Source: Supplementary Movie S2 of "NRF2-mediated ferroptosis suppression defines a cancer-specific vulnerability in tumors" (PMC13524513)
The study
The authors use mice in which a Kras G12D lung tumor is started with FlpO virus and Nrf2 can be deleted later by tamoxifen-activated Cre (Kras FSF.G12D/+; Nrf2 Fl/Fl; Rosa26 CreERT2/CreERT2, "KNR"). They ask what losing Nrf2 does to established tumors and to isolated tumor cells.

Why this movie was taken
To follow two mRNAs in single live lung cancer cells isolated from KNR mice. Cells carry transfected LNA probes that are quenched until they bind their target mRNA, reversibly, so brighter signal means more mRNA. Green: Akr1c6, an NRF2 target gene. Red: Acsl4, a gene associated with ferroptosis (iron-dependent cell death). Cells were most likely treated with 4-OHT to delete Nrf2; the file does not say so. Single panel, confocal. The paper states one image every 8 h for 72 h, with 0 h being 24 h after the start of treatment; no clock is printed. Scale bar probably 100 µm (value from the matching figure).

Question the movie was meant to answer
Do the Akr1c6 and Acsl4 signals in individual cells change over time, and in what way, and do the cells persist?

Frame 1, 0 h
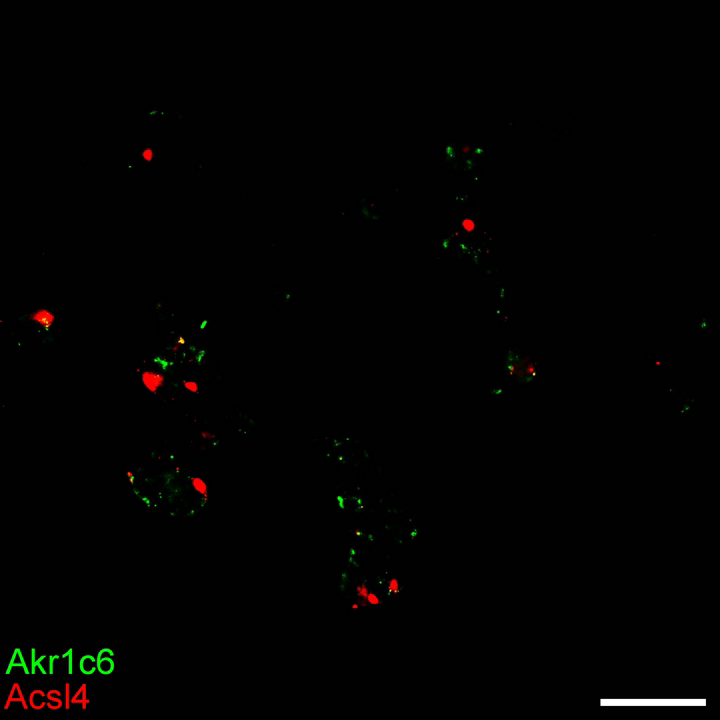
These are Kras-driven mouse lung tumor cells whose redox defenses depend partly on NRF2. Under oxidative stress, NRF2 escapes KEAP1-directed degradation and switches on protective genes, including the aldo-keto reductase Akr1c6; enzymes of this family reduce reactive carbonyls, some of them products of lipid peroxidation. ACSL4 works on the vulnerable side, activating polyunsaturated fatty acids for incorporation into membrane phospholipids, the substrate that peroxidizes in ferroptosis. If 4-OHT was given, Cre should be deleting Nrf2, so Akr1c6 transcription should fall as existing mRNA decays; whether Acsl4 also shifts, and whether cells survive, is the open question.

At this first time point, already about 24 h into treatment, the cells still contain both transcripts. Akr1c6 signal is scattered as puncta and small patches through most groups, and one rim of puncta outlines a rounded structure about 70 µm across, more likely a tight cluster than one cell, so the NRF2 program has probably not fully run down. Acsl4 signal is uneven: intense in a few compact bodies beside the Akr1c6 puncta, faint elsewhere. Those bodies may be mRNA-rich regions, but probe trapped in vesicles or dying cells could look similar; in other cells most LNA oligonucleotide taken up stays in endosomes and lysosomes (PMC6344898). Only in a few spots do the two signals overlap. Without a pre-treatment frame or membrane marker, neither earlier change nor viability can be judged.

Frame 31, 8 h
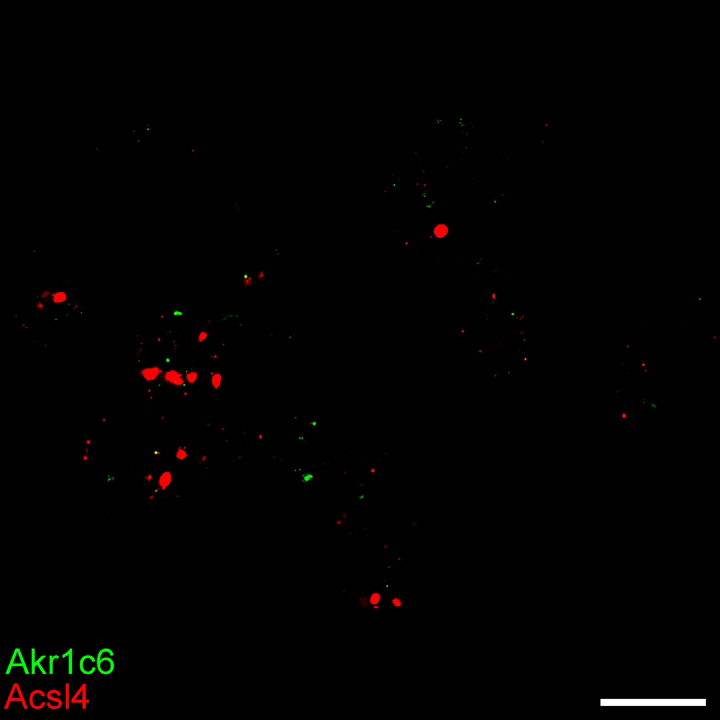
The tumor cells are losing Akr1c6 mRNA while Acsl4 mRNA holds or rises. Akr1c6 patches in the left-hand group have shrunk to a few spots, the rim of puncta that outlined the large rounded cell below is gone, and the groups to the right have dimmed too. If Nrf2 was deleted, this fits a stopped program: NRF2 protein is short-lived in other cells, so target transcripts would decay without replacement.

Acsl4 changes less evenly. The left-hand group goes from two intense bodies to five, and small Acsl4 puncta now dot several groups, but the bright body at the upper left is no longer seen. The rise could reflect indirect derepression or stress-induced transcription, or bodies moving into the focal plane. The opposite trends argue against general probe loss or defocus, though not against faster fading of the Akr1c6 probe alone. Most groups keep some signal near their earlier sites, so widespread detachment is unlikely, but viability remains unproven.

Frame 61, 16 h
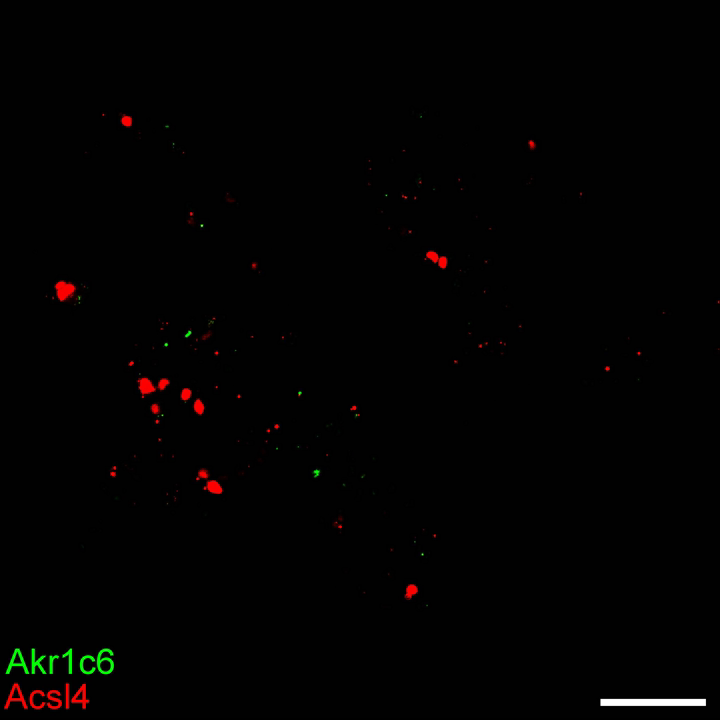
The tumor cells keep losing Akr1c6 mRNA while Acsl4 signal is maintained or slightly higher. The right-hand groups have lost nearly all their Akr1c6 puncta but keep small Acsl4 puncta, as expected if decaying transcripts are not replaced after Nrf2 deletion. A few compact Akr1c6 spots persist, notably above the left-hand bodies and in the central group; these may be stable RNA, trapped probe, or cells with incomplete deletion.

Acsl4 no longer rises uniformly. The left-hand group still has about five bodies, rearranged, and the far-left body is larger. A bright body is again present at the upper left, close to the field edge, so its absence at 8 h was probably passage out of view or focus. One round upper-right body gives way to two touching ones of similar size, as cell division, fragmentation or a hidden neighbour could produce; added transcription is not required. At roughly 10–15 µm, if the bar is 100 µm, the larger bodies are too big for ordinary RNA granules; whole small cells, shrunken cells or packed vesicles are plausible.

The pair below the left-hand group moves about 30–45 µm toward the middle while the far-right puncta shift the opposite way, so the groups are rearranging locally. Viability remains unproven.

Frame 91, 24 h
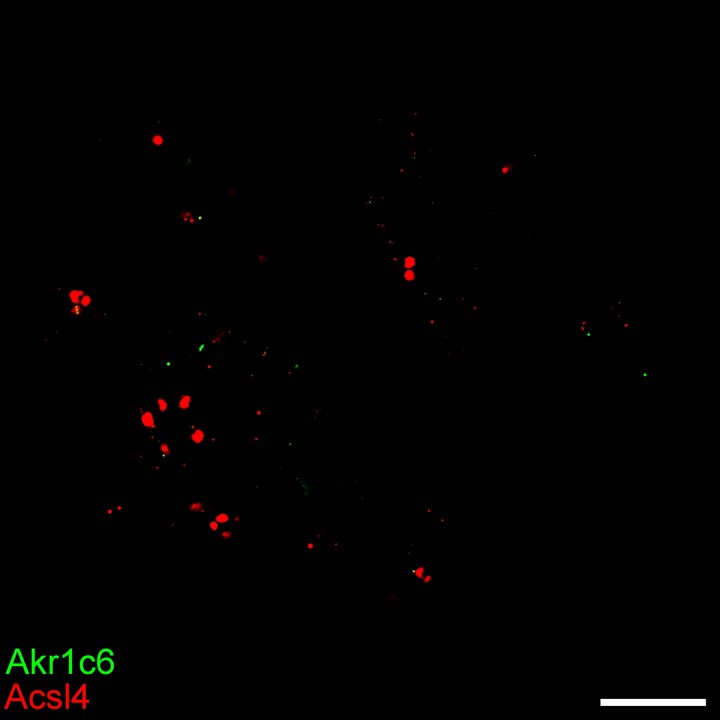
The tumor cells have largely passed the steep phase of Akr1c6 loss and now hold a low residue, while Acsl4 signal stays strong. The central Akr1c6 patch fades to a faint smear, as expected if decaying mRNA is not replaced, but two compact spots above the left-hand group change little. Such stable spots are more likely protected RNA, trapped probe or incomplete deletion than ordinary turnover. Two distinct Akr1c6 spots now appear in the far-right group, so its near-complete loss at 16 h was probably overstated.

Acsl4-bright bodies increase from about 12 to 18 but are mostly smaller: the far-left mass resolves into two, the pair below the left-hand group becomes four, and the bottom body is again two. Their combined area falls by about 15%, so the extra bodies fit separation, division or fragmentation of existing ones, or a focus change, better than new transcription. A few Akr1c6 spots overlap or abut Acsl4 signal, perhaps in shared vesicles.

The upper-right pair moves about 30 µm and the far-left bodies about 13 µm, both toward the middle of the field. Opposed shifts rule out simple stage drift and favour the groups drawing together, by migration or by retraction of the layer they sit in, though passive displacement remains possible.

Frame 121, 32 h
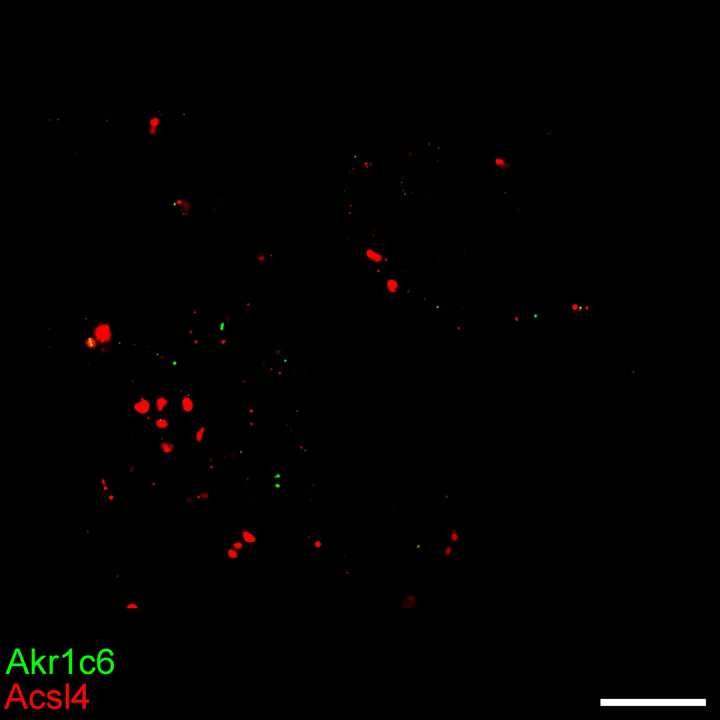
The cells now sit on a low Akr1c6 plateau rather than continuing to lose the transcript, while Acsl4 signal persists. The two compact Akr1c6 spots above the left-hand group are still there, and two sharp spots appear in the central group near its earlier faint smear. Residual mRNA coming into focus or gathering in vesicles could explain them, as could transcription in a cell that escaped deletion; two spots do not show recovery of the NRF2 program.

Acsl4 remains strong without a clear lasting gain: the left-hand group goes from five large bodies to six, one of them narrower, while the far-left pair becomes one larger body, suggesting fusion or overlap. The upper-right pair, touching at 24 h, now lies more than 30 µm apart. The two bodies therefore move independently, as separate cells would; lobes of one vesicle would not travel so far unless they lay in a very large cell.

At the far left, the body containing both signals has shifted roughly 35–40 µm along with its neighbour, suggesting that one cell or cluster carries both. The upper-right and bottom pairs move in opposite directions, strengthening the case for active migration of living cells, though dead or loosely attached material could also be carried.

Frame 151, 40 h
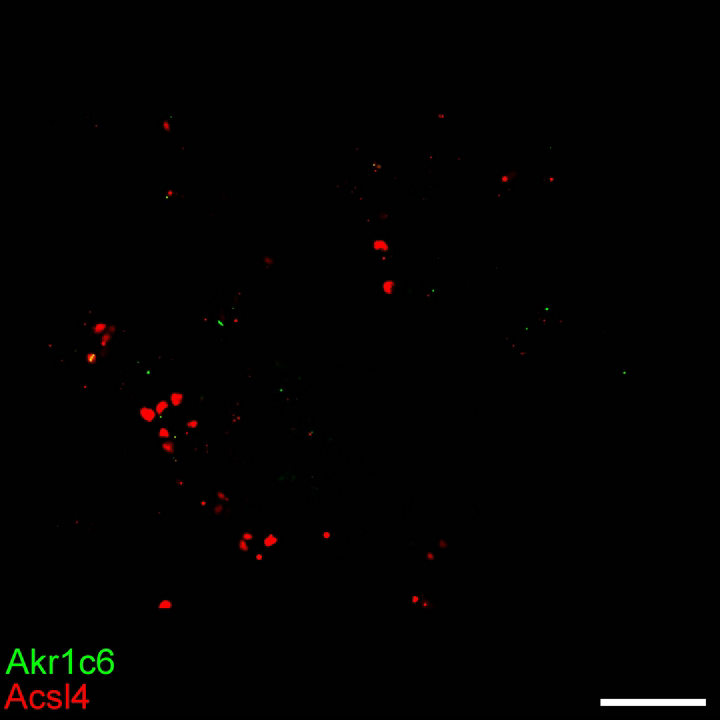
The cells lose part of their remaining Akr1c6 signal, with no sign that the NRF2 program is returning: the Akr1c6-positive area roughly halves since 32 h, to about a tenth of its starting value. Much of that drop is the two sharp spots in the central group going back to a faint smear, so focus or transient clustering explains them better than an escaped cell restarting transcription. The elongated spot above the left-hand group persists but is dimmer, fitting slowly lost probe or protected RNA.

Acsl4 is redistributed rather than induced, and its bright area dips by about a fifth. The left-hand group keeps six bodies but draws together, and the trio below it becomes four. The large far-left body is now smaller, with dimmer pieces beside it; vesicle separation, cell fragmentation or a focus change could each do this. The far-right group loses its brighter Acsl4 spots and moves about 30 µm toward the middle of the field.

The body carrying both signals has moved away from its neighbour, roughly doubling their separation, which weakens my suggestion that one cell carries both. Most groups persist and rearrange. The fall in both signals could include a small focus change, and viability remains unproven.

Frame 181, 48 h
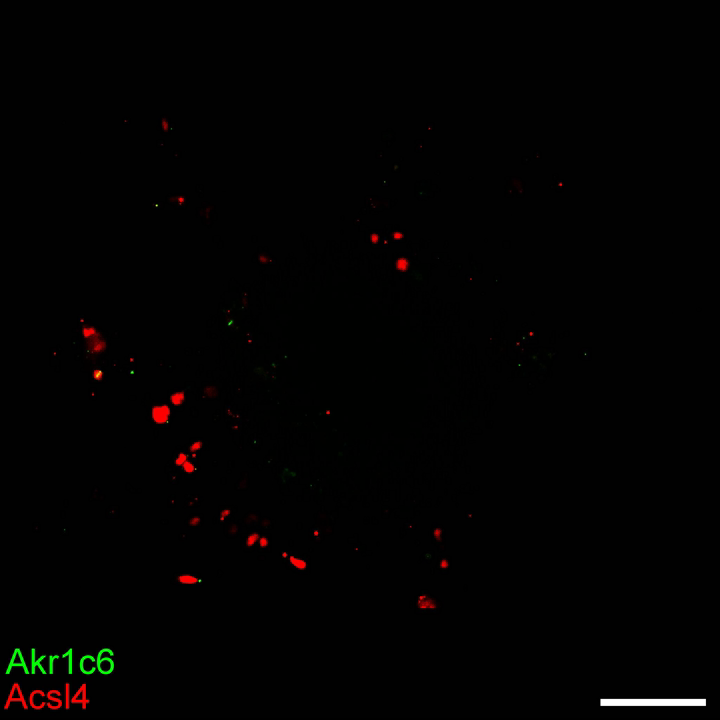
The cells' Akr1c6 signal drifts lower still, to under a tenth of its starting area, and they keep rearranging their Acsl4 bodies without a clear overall trend. Akr1c6 is a faint smear in the central group plus a few compact spots. The elongated spot above the left-hand group has turned and dimmed by about a third, so it is slowly losing signal, though it has outlasted most other Akr1c6 puncta; trapped probe or protected RNA still fits.

The left-hand Acsl4 group, which had drawn together by 40 h, now separates: two upper bodies become one larger one, by fusion or overlap, while the lower three move off together by roughly 20–30 µm. This suggests that a single cell or cluster carries the trio, probably by slow migration, though passive displacement could also move it. At the upper right, two bodies become three: the upper one gives way to two bodies that together have slightly less than its area. Division or fragmentation would share signal out this way, whereas new accumulation would not.

A haze now joins the far-left bodies, perhaps dispersed Acsl4 mRNA, probe leaking from vesicles, or out-of-focus signal. The bottom body, previously cut by the field edge, is now fully visible, so earlier bottom-edge counts are unreliable. Viability remains unproven.

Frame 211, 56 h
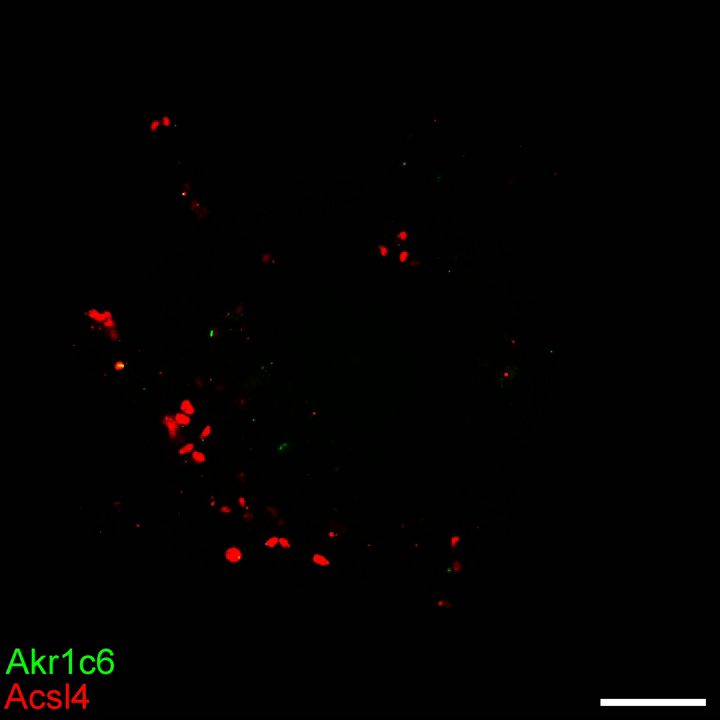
The cells hold very little Akr1c6 mRNA while Acsl4-bright area grows by about a quarter, partly in the left-hand group. More transcript, more probe uptake or bodies coming into focus could each account for that gain. The central Akr1c6 smear has only sharpened slightly, within its earlier flicker. The Akr1c6 streak inside the far-left double-signal body turned and travelled with it, supporting one shared compartment, perhaps a vesicle or dying cell holding both probes.

The large Acsl4 body in the left-hand group gives way to two compact bodies and a ragged one around the former pair, so overlap now seems likelier than fusion. The lower trio moves back toward them, weakening sustained migration. Below, the elongated body may be the one that now appears round, about 14 µm across, with an Akr1c6 spot still beside it; but that requires a 50 µm move while its neighbours shift about 20 µm, so the match is uncertain. Cell rounding, death or a turned body could explain it.

Far-left bodies and the left-hand group move about 15–20 µm toward the middle, while a far-right Akr1c6 spot moves about 30 µm the other way. The two sides are closing in, as if cells migrate together or their layer retracts. A dying layer could also retract, so viability remains unproven.

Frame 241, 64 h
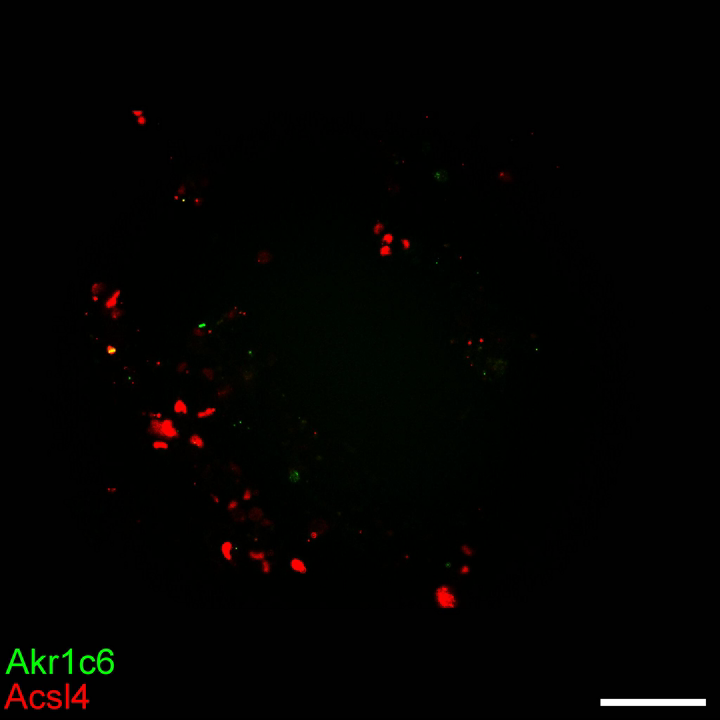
The cells still show no convincing return of the NRF2 program, although residual Akr1c6 is easier to see. The central smear is now a rounded, speckled patch roughly 10 µm across and about 30 µm away, if it is the same one, and similar faint patches lie at the upper right and in the far-right group. These look more like cells with low cytoplasmic mRNA than trapped probe. However, Akr1c6 background has risen in a broad glow centred on the field rather than on any cell group, so brighter illumination, exposure or medium fluorescence can explain the better visibility. The bright Akr1c6 rod and the streak in the double-signal body brighten together, as such a change in imaging would make them do, so their apparent stability says little about mRNA turnover here.

Acsl4 stays strong. The body that was round at 56 h is probably the one now bean-shaped, making terminal rounding less likely. The upper-right group, three bodies at 56 h, now has four small ones, by division, fragmentation or a dim neighbour brightening. A large ragged body, nearly 20 µm across, appears where the bottom group had only a dim one; it lies against the field edge, so it may simply have moved into view. Bottom-left and bottom-right groups shift apart, favouring local movement over stage drift. Viability remains unproven.

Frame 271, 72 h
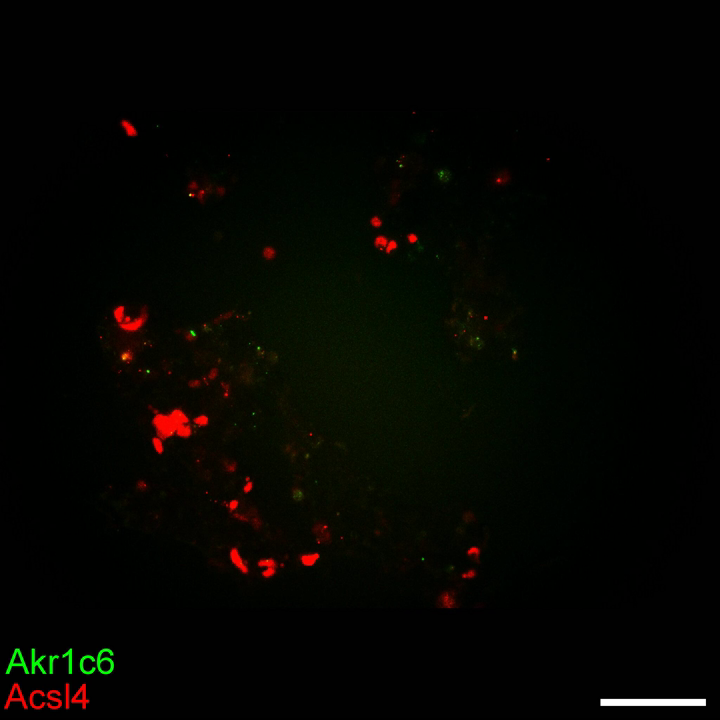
The cells end the series with low Akr1c6 and strong Acsl4 signal, now brighter and more merged in places. The left-hand Acsl4 bodies draw into one mass nearly 40 µm wide with two satellites. The far-left bodies form a crescent around a dark space, perhaps cytoplasm around a nucleus or vacuole. Clustering, new accumulation or stressed cells coming together could each explain this. The Acsl4-bright area is over 40% larger than at 64 h, but background rises in both signals as a glow centred on the field, between groups as well as on them, so much of this last jump may come from imaging rather than mRNA.

The glow reveals faint sheets and clumps of cell material around the puncta, with clear edges at the lower left and far right, so attached material still surrounds the probe signal. Faint Akr1c6 speckles at the far right often coincide with Acsl4 signal, so autofluorescence or trapped probe is as plausible as renewed transcription. The Akr1c6 rod persists, but the streak in the double-signal body has lost about half its signal and become diffuse, as if its contents dispersed or left focus.

Most groups persist to 72 h without widespread loss, but this shows neither that every cell survived nor that any died by ferroptosis.

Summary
In these Kras-driven tumor cells, NRF2 normally sustains protective genes such as Akr1c6, while ACSL4 supplies peroxidation-prone membrane lipids. If 4-OHT deleted Nrf2, existing Akr1c6 mRNA should decay without replacement; NRF2 protein itself lasts only about 15 min in unstimulated cells (PMC3338841). At 0 h, Akr1c6 puncta and patches are scattered through most groups, and one rim outlines a structure about 70 µm across, more likely a cluster than a single cell. The Akr1c6-positive area falls by about 70% in the first 8 h and 80% by 16 h, flickers at 24–32 h, and reaches its lowest level, under a tenth of the start, at 48–56 h. The small rise at 64–72 h comes with a field-wide glow.

Acsl4 does not follow. Its bright area rises by about a third by 16 h, fluctuates and is almost back to the start at 40 h, then is about 45% above it at 56–64 h and double at 72 h, when the glow inflates it. Bright bodies double from about 9 to 18 by 24 h while becoming smaller, then stay near that number. Meanwhile the groups on both sides close in: far-left bodies end about 80 µm further inward, and a far-right spot travels about 120 µm inward between 24 and 72 h, roughly 2.6 µm/h. Migration, compaction or retraction of the cell layer could do this; stage drift cannot.

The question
Partly answered. Akr1c6 falls early and stays low, which is the clearest result. Acsl4 is maintained, with an uneven gain that is convincing at 16 and 56 h and least secure at 72 h. Within this movie, the opposite trends argue against general probe loss. In the sister movie of Nrf2 and Ptgs2, both signals fall: Ptgs2, another ferroptosis-associated gene, loses about 97% of its bright area, and Nrf2 holds at 8 h before dropping to about a third by 24 h. That fits loss of Nrf2 mRNA and shows that Acsl4 persistence is not simply what every probe does. It also shows that signal can vanish for a gene chosen as a ferroptosis marker, and that Akr1c6 fell here before Nrf2 did there, so the Akr1c6 loss cannot be credited to Nrf2 deletion alone. Neither movie is an untreated or Nrf2-intact control, and treatment is unstated.

Signal-bearing groups persist to 72 h, but sampling every 8 h without membrane, nuclear or death markers does not let me follow individual cells securely or prove survival. Ferroptosis is not shown.

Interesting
1. A compact Akr1c6 rod above the left-hand group, 7–10 µm long, is probably the same object from 0 to 72 h. It loses about two-thirds of its signal by 48 h, less than the total Akr1c6 area, then brightens with the late glow. Trapped probe or protected RNA seems likelier than normal mRNA (moderate confidence). Fixed-cell FISH with independent probes, a scrambled LNA probe and a lysosome dye would test this.

2. At the upper right, one round Acsl4 body at 0–8 h becomes a touching pair at 16–24 h, a pair more than 30 µm apart at 32 h, three at 48 h and four at 64 h, with smaller bodies later. Cell division sharing out probe, or stepwise fragmentation of a dying cell, would look alike at 8 h intervals (low confidence which). The larger bodies, 10–15 µm across, are far bigger than single LNA-filled vesicles measured in other cells, about 1 µm³ in volume (PMC6344898), so whole cells or packed vesicles are likelier. Nuclear and membrane labels with a death dye, imaged every few minutes, would distinguish these.

3. At 72 h, Acsl4 is strongest in the left and lower groups, while the far-right group has mostly faint, mixed speckles. Cells may differ in deletion or in Acsl4 response (low confidence, given the glow). Single-cell Nrf2 genotyping or NRF2 staining matched to both transcripts would test it.

